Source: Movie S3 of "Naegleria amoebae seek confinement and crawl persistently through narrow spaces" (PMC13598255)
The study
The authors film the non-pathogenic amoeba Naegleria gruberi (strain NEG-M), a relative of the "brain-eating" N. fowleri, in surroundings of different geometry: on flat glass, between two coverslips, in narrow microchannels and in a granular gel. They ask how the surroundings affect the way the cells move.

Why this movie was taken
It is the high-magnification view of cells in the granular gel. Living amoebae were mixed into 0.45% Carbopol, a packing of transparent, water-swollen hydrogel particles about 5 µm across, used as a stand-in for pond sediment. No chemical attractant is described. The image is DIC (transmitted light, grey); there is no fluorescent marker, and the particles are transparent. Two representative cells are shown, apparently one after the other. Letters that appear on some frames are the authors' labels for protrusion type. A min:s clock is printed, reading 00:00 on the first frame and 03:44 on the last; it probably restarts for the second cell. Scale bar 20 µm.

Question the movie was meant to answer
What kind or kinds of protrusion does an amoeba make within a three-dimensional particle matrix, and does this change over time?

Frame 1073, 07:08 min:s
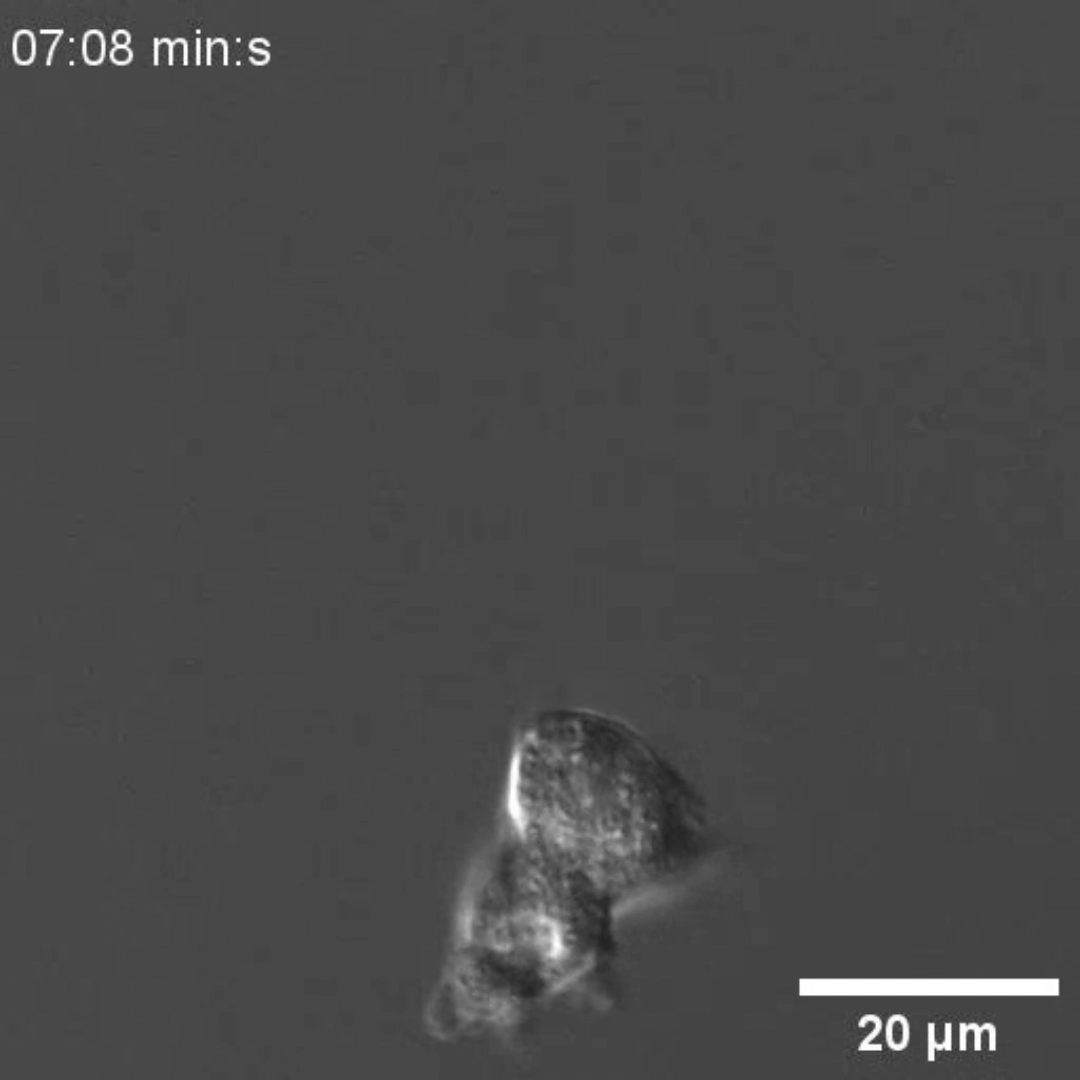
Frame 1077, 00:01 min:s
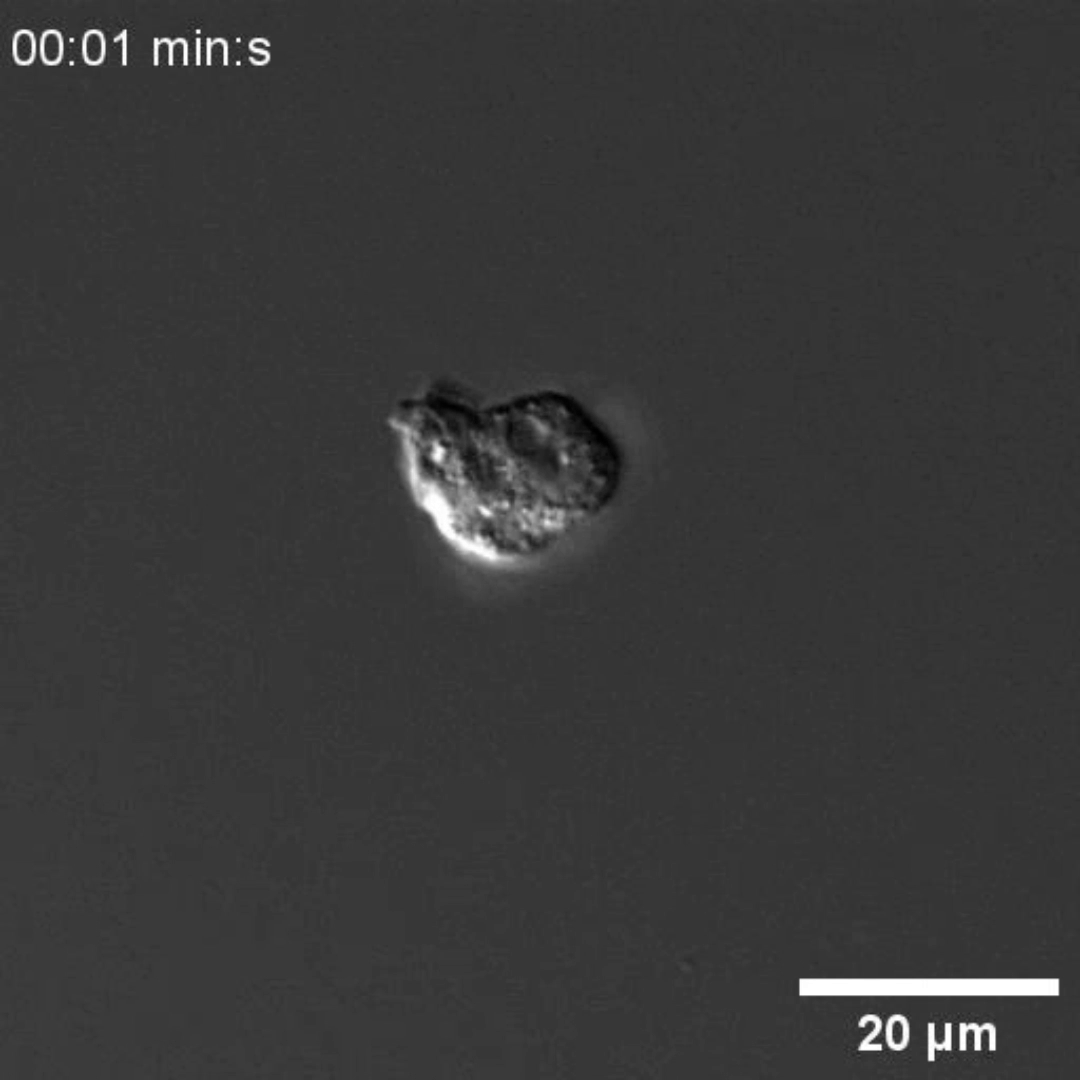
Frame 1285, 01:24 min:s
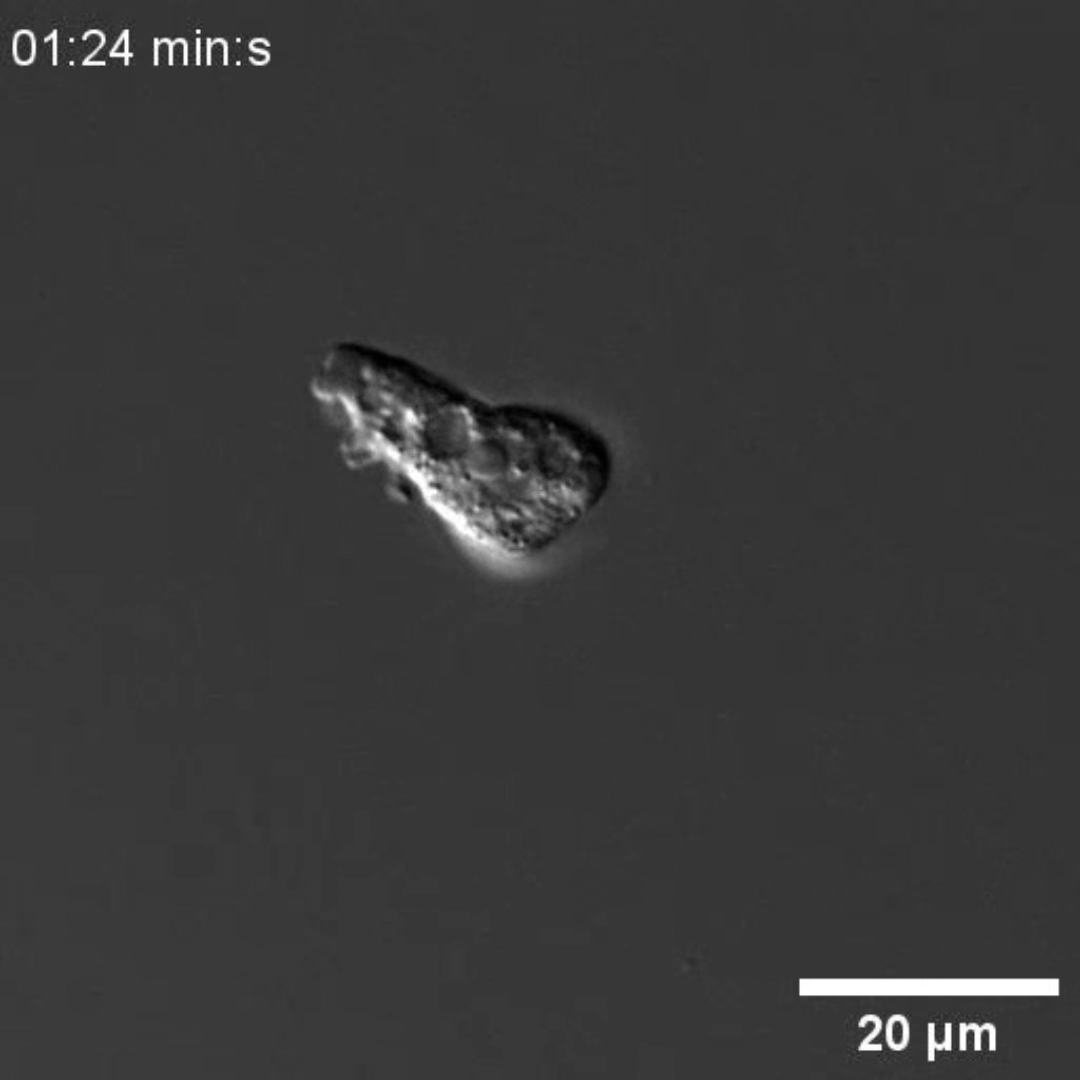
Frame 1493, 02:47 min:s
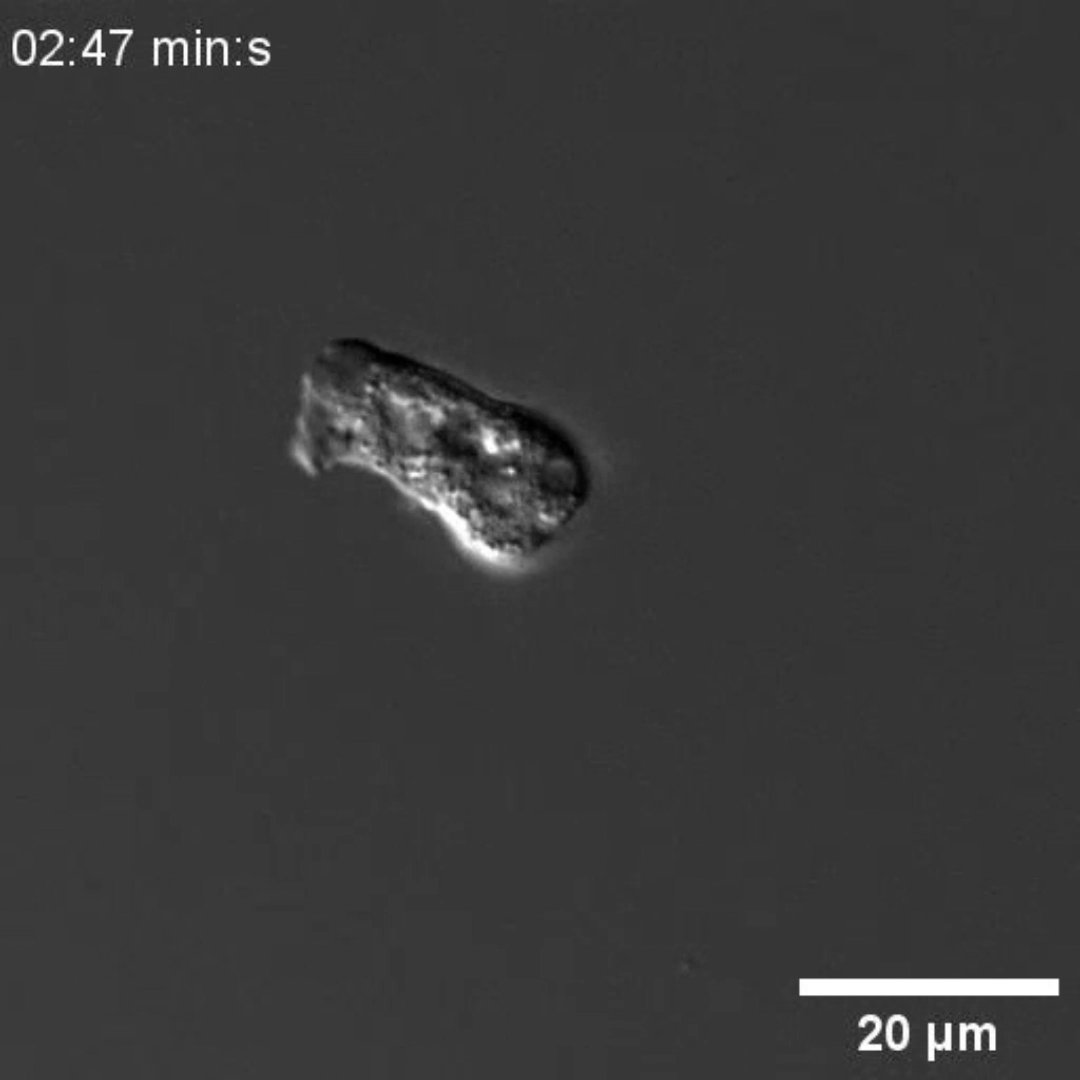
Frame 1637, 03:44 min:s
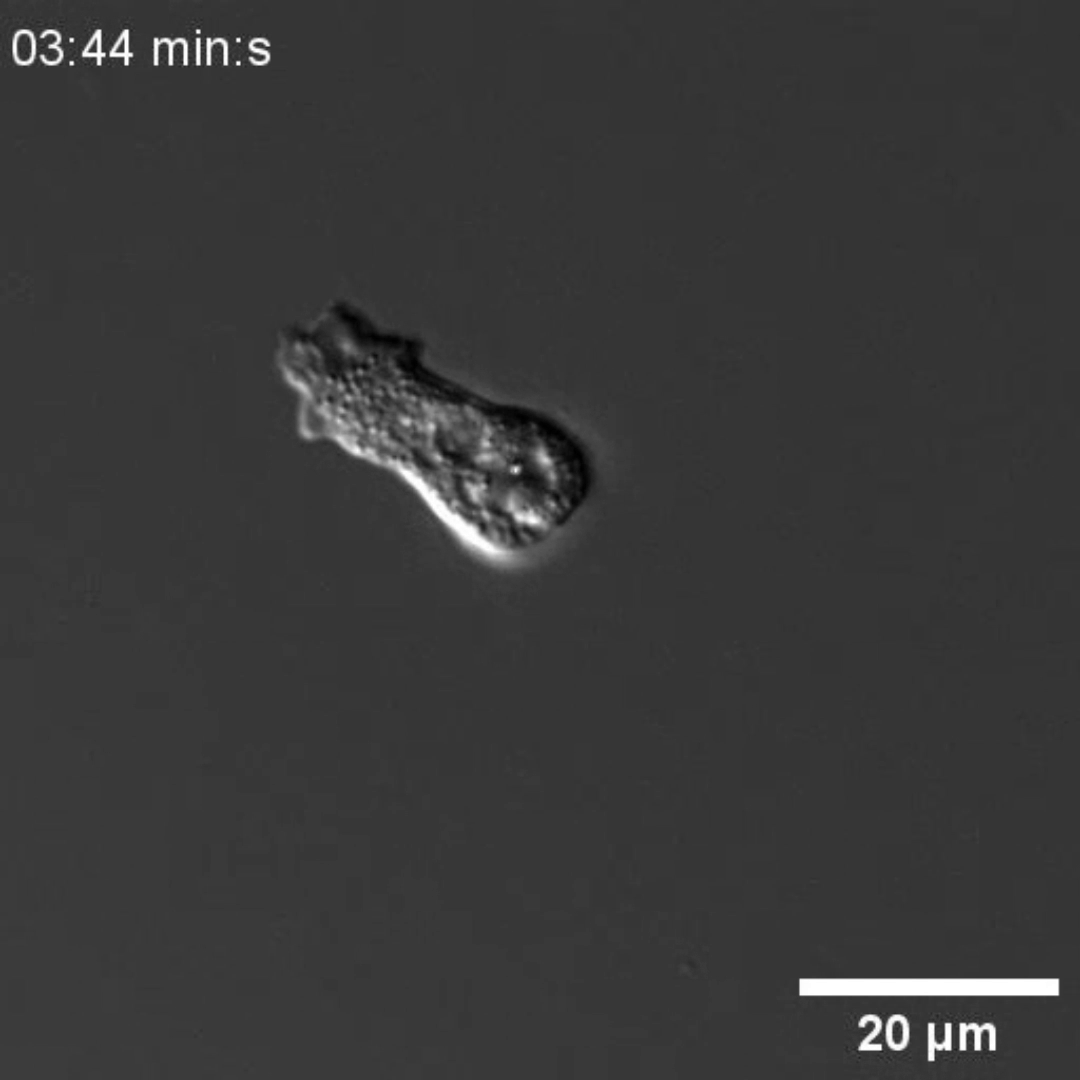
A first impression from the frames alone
A lamellar horn and a bleb side by side on one front. Seen: from about 03:06 one corner stretches over tens of seconds into a thin, sheet-like horn. At about 03:19 the membrane by the opposite corner, already being drawn in, rounds out within about a second into a clear lobe about 3 µm wide. The bleb then shrinks and granules move toward the horn. Known: blebbing needs pressure and weak membrane-cortex attachment, while lamellae need branched actin. Inference: the cell sets protrusion type locally, micrometre by micrometre, and does not switch mode as a whole. The bleb arises where the sheet is retracting, so a withdrawn lamella may leave weakly attached membrane that pressure can lift.

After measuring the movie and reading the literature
A flat sheet and a bubble share one front
At the front of one Naegleria amoeba in gel, a slowly growing sheet and a suddenly appearing bubble sit side by side in one event; the paper's authors label both in this movie and already report that cells use the two together.

Why the bleb arose where it did is not established: the two candidate rules were tested on ten abrupt front advances of the same cell and neither passed. What stands is one event, in one cell, that the authors have already labelled and described.

An amoeba pushes forward either by growing an actin-filled sheet (a lamella) or by letting pressure lift its membrane into a bleb. The reader saw both on one front and suggested that the bleb arose where a sheet was being withdrawn.

The pairing is real. The upper corner stretches 2.2 µm in about 12 s up to frame 1564. Between frames 1567 and 1573 (2.4 s) membrane advances across the neighbouring front, leaving the former edge visible inside it. The rear of the cell is quiet then (z 0.0 and 0.7, against 4.5 and 10.0 at the bleb site), so refocusing does not explain it. Details need correcting: the gain is a crescent of roughly 9.6 by 1.4 µm, not a 3 µm corner lobe; it shrinks by only 0.4-1.2 µm; and it becomes granular later. The horn's first step, at 1534, may be partly focus.

That a cell can run both modes at once is the paper's own conclusion. L and B are printed together here, the only such episode my detector found among three B and three L episodes in the movie, and the text says cells in gel use both 'simultaneously', citing this movie. Movie S1 shows the same on glass. In Movie S2 protrusion type could not be judged.

The proposed cause fares worse. Three of ten sites had been retracting, against 19% of edge pixels (p=0.14). Concavity, which I first preferred because the horn's growth deepened the dent (5.9 to 9.6 µm2) that the bleb then reduced to about 4.4, holds at one of ten sites against 38% (p=0.66). The ten mix blebs, lamellar steps and focus steps, so the test is weak, but it supports neither. Curvature-guided blebbing beside pseudopods is known in Dictyostelium (PMC5532237; review PMC9337749).

Seen: shapes and timing. Untested: actin, pressure, membrane attachment, the invisible beads, and local control. Fig. 4A could not be opened and shows the other cell; Figs S2 and S7 were viewed. Deciding the cause needs many blebs, classed with an actin and a membrane marker, scored against both prior edge motion and curvature.

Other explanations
(1) Bleb triggered by a withdrawing lamella (reader's idea). For: part of the site had moved back 0.53 µm. Against: the main part was stationary (-0.07 µm); 3 of 10 sites against a 19% baseline is not distinguishable; abrupt advances ending at 1384 and 1489 (5.5, 6.1 µm2) began from nearly still edges (0.07, 0.13 µm), the latter partly focus-confounded. About 0.2.
(2) Concavity made by the growing horn. For: the front's hull deficit rose 5.9 (1534) -> 9.6 (1552) and fell to about 4.4 after the bleb; known in Dictyostelium. Against: local concavity at the site was slight (occupancy 0.51, 68th percentile) and 0.42 (24th) for its lower part; 1 of 10 sites concave overall. About 0.3.
(3) Refocus or an out-of-plane lobe coming into view. For: focus-like steps at 1504 and 1534, lower spike defocused beforehand. Against: rear unchanged at 1570-1573. About 0.07.
(4) Horn is itself a bleb or focus step. For: its first micrometre came in one step at 1534. Against: further slow growth, authors label it L. About 0.1.
(5) Invisible gel beads shaped both. Cannot be tested here.

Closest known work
PMC13598255 (source, opened in part): same event labelled and simultaneous use stated; nothing about the coexistence is left as new. Only the cause of the bleb site is left open.
PMC5532237 (opened, passages): Dictyostelium, with F-actin marker and chemoattractant; blebs form at concave flanks beside pseudopods; past extensions and retractions named as sources of geometry. My data neither extend nor contradict it firmly.
PMC9337749 (opened, passages; review): negative curvature favours blebs.
PMC5010735 (opened, passages): zebrafish mesendoderm alternates blebs and actin-rich protrusions.
PMC5051935 (opened, passages) and PMC7007555 (abstract only): confinement or pressure shifts Dictyostelium toward blebs.
PMC4773234 (abstract only): lamellipodia combined with blebs at one leading edge in mesenchymal precursors.
PMC12687775 (preprint of the source, search only).

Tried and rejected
Duplicate or spliced frames in the window: none. Refocus at bleb onset: rejected by the quiet rear; the horn's first step stays suspect. First segmentation was contaminated by printed letters and redone. Retraction and concavity rules: 3 of 10 and 1 of 10 sites, neither above baseline. My earlier preference for concavity is withdrawn to 0.3. Letter template search failed to print and was replaced. Movie S2: too low in magnification for protrusion type.

